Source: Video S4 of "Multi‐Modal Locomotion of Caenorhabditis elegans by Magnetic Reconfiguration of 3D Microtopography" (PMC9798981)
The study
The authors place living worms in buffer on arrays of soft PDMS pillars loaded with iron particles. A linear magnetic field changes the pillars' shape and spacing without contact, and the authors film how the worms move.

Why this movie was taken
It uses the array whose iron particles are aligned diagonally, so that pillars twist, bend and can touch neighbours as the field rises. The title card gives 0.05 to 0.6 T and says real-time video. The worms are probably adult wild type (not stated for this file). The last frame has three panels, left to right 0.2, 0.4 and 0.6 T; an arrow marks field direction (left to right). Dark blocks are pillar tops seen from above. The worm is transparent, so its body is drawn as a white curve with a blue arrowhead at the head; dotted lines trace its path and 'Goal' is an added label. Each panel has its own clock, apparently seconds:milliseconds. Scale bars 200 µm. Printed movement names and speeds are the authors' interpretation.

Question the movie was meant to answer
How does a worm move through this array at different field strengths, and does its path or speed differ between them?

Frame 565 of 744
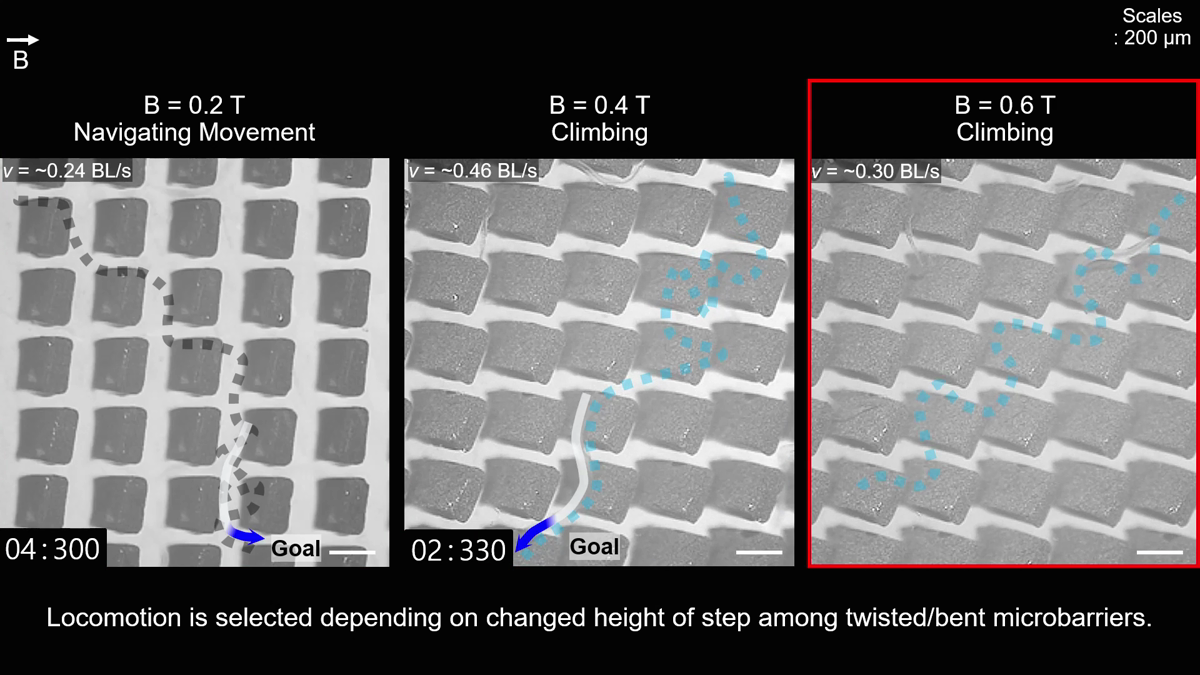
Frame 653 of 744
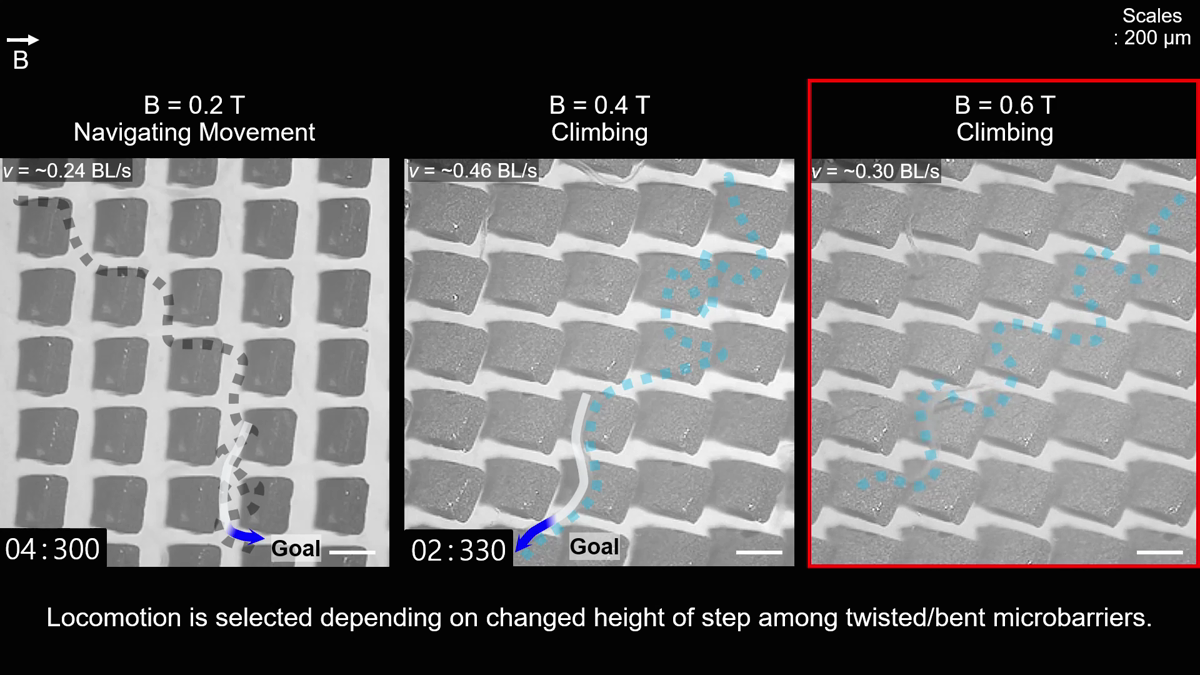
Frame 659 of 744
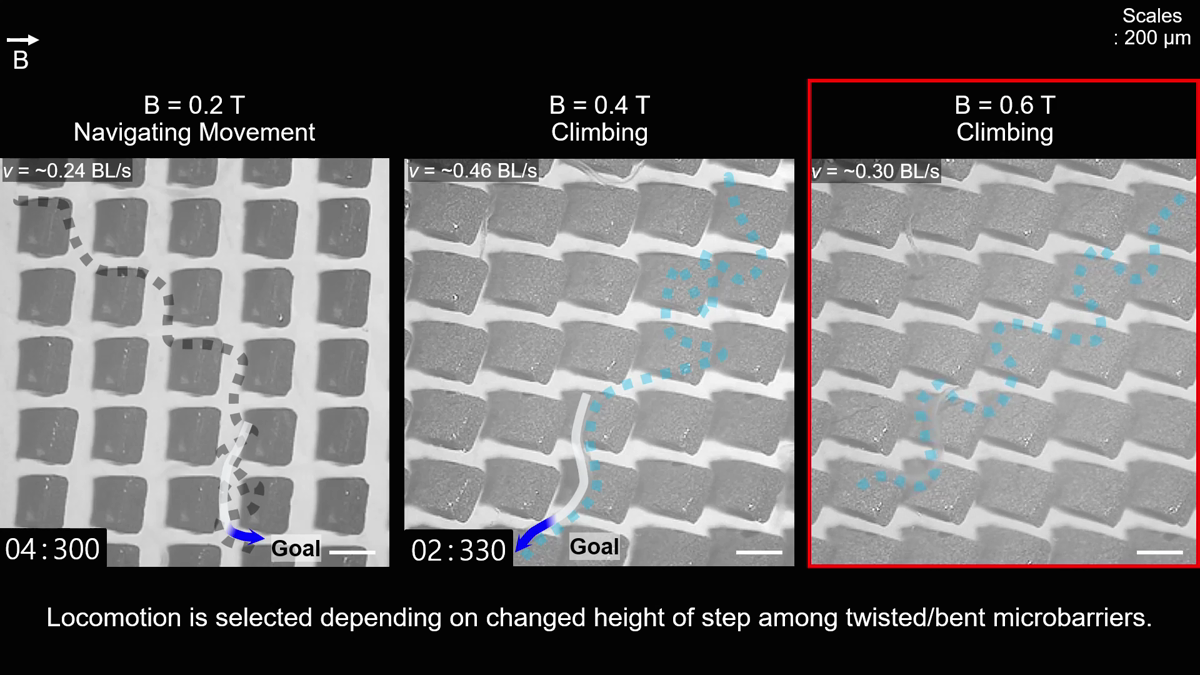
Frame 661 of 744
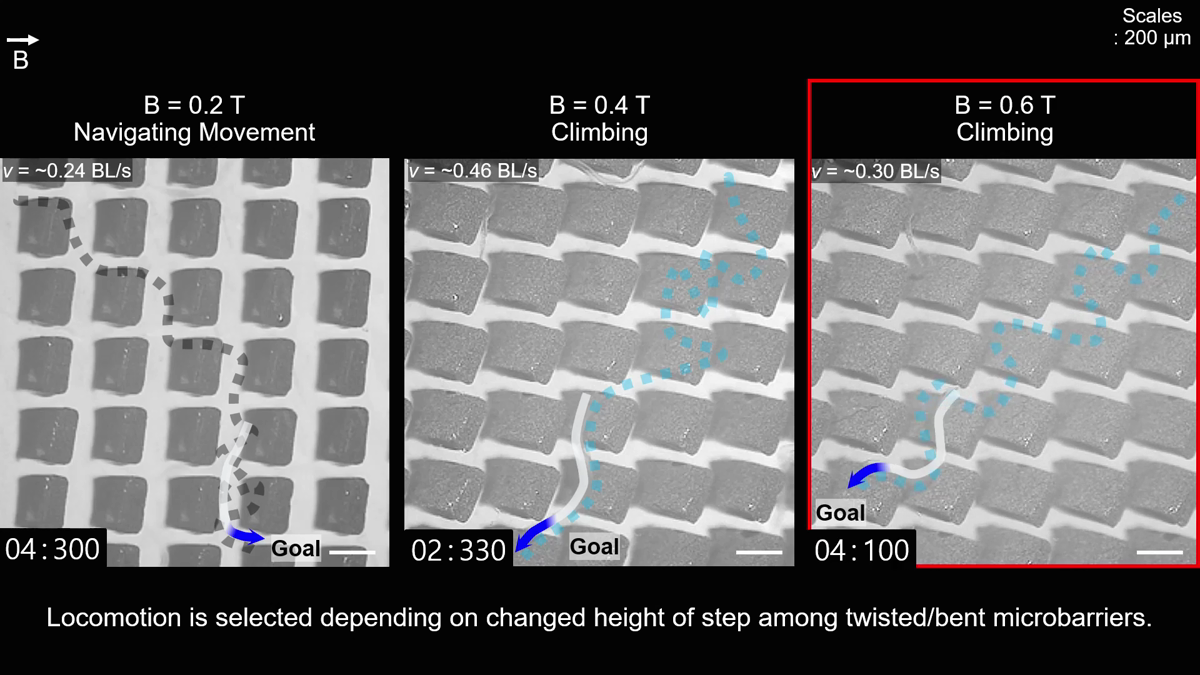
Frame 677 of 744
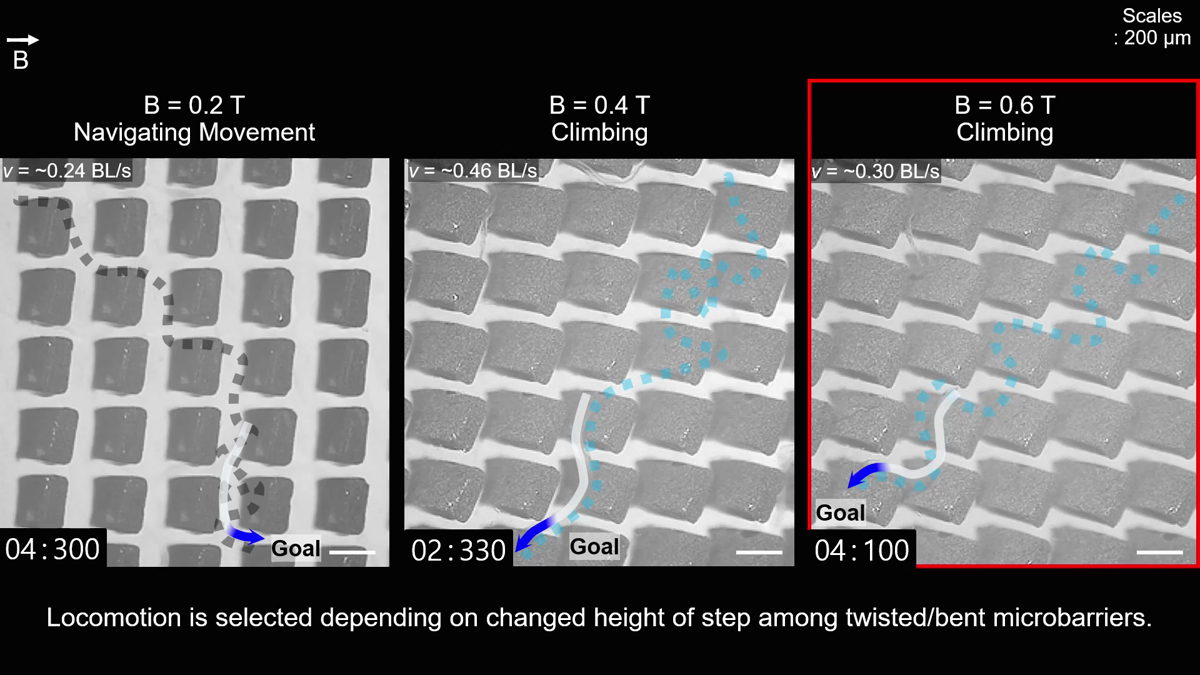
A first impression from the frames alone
Body wave appears locked to the pillar lattice, one row and one column per wave. Frames: the worm takes nearly the same pose at about frames 572, 612 and 651, each displaced by one row and one column. It lies along a pillar's upper edge with its front turned down near the seam. Intermediate poses at 592 and 631 also match. Established: C. elegans carries bends tailward by proprioceptive coupling and adapts its wave to load. Inference: pillar edges may entrain the undulation, so that each bend is triggered or held at an equivalent lattice site. The alternative is a natural wave that happens to match the pitch. Only about two and a half cycles are seen in one animal, so locking is suggestive.

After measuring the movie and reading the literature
Worm's body wave matches the pillar spacing
On magnetically tilted pillars, one worm repeated nearly the same body pose each time it moved one pillar row and one column, over two waves, much as worms in fixed post arrays are already known to do.

The decisive test, many worms with pitch or step height varied, cannot be run on these files, so what follows is a confirmed pattern with an untested cause.

In the 0.6 T panel one worm returns to nearly the same pose each time it has moved one column and one row, in both one-cycle repeats available. Subtracting the still background makes the transparent animal plain. The array repeats every 74-75 px across and 69 px down. Matching each pose to the best later one gives steps of about (-77,68) px after one wave and (-153,137) after two, against lattice values of (-75,69) and (-150,138). Most superposed pairs nearly coincide after a one-cell shift, though the last three are offset at the front, and matches weaken as the clip ends. The match is not made by pillar contrast: a synthetic see-through worm placed off the lattice is not pulled onto it, and the authors' dotted path repeats with the same step, rms 12.6 px.

Does the lattice set the wave? Two things lean that way. The 0.4 T worm, at the same pitch, repeats once after about one column and two rows, a wave of about 700 um rather than 450; but it lies 8 px off the lattice, and its early frames match other shifts weakly. A supplementary figure shows about four waves at one row each, possibly the same animal; read by eye it drifts about a third of a cell along the row, so row-by-row stepping is better supported than locking on both axes. A constant step as the worm speeds up proves nothing, since crawling without slip gives that on any surface. I could not measure a natural wavelength. My inference is that edges and gaps supply push points and guide the head, with the body following; coincidence remains a serious rival. No reset of the nervous rhythm is shown, and one trp-4 path also steps roughly row by row.

The source paper plots the path (Figs 3b-iii, S14) and calls the oscillation an intrinsic sinusoidal heading; the passages read do not compare wave with pitch. S11, S12, S15 and S20 were read only as captions. The general effect is known: Park and colleagues (2008) found that worms in buffer-filled square post arrays run along the diagonal, about one wavelength per cycle, when spacing suits the wave, and that touch mutants do not sustain it. What is left as new is the climbing version on tilted blocks, in one worm, and a weak hint of a second ratio.

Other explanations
1) Coincidence of the natural wavelength with the diagonal pitch, about 30%. For: no-slip crawling keeps its wavelength at any frequency, so a constant step is not diagnostic; x drift in S14a; only two repeats. Against: match on both axes; different 0.4 T wave, one case. No natural wavelength could be measured: the free worm in s003 coils. 2) Sensory entrainment, edge contact resetting the rhythm, about 12%. For: Park 2008 reports mec-4 and mec-10 failing to sustain the matched gait; this paper reports no climbing in mec-4. Against: no phase reset measured; one trp-4 climbing path in S18a also zigzags roughly row by row by eye. 3) Contrast or overlay artefact, about 3%. Against: synthetic control at 0.6 T and the independent path; the control was not repeated for 0.4 T.

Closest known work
PMC2430527 (Park et al. 2008, opened; text and captions, figures not viewed). Same: C. elegans in buffer in a square post array runs along the diagonal, travelling about one wavelength per full cycle and contacting post 1, post 2 at half cycle, post 3 at full cycle; strongest at 425-475 um spacing; mec-4 and mec-10 do not sustain it. Differs: upright round posts that the worm weaves between, larger pitch, about 1.9 Hz. Left as new here: a worm climbing over tilted joined blocks at about 325 x 300 um pitch with a wave of about 450 um, in one animal. PMC8560089 (locomotor phase response) seen as abstract only, not opened. PMC9798981 is the source (opened).

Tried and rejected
Centroids of difference masks: rejected, the mask fragments and the centroid jumps. Mean mask overlap by fixed lag: moderate only, replaced by best-match search. Free-chamber worm in s003 as natural-wavelength control: coils and leaves the field. 0.2 T panel and pairwise 0.6 T array: the worm passes between pillars and reverses or dwells, not scored. Speed change as evidence of locking: rejected, since no-slip crawling predicts the same.

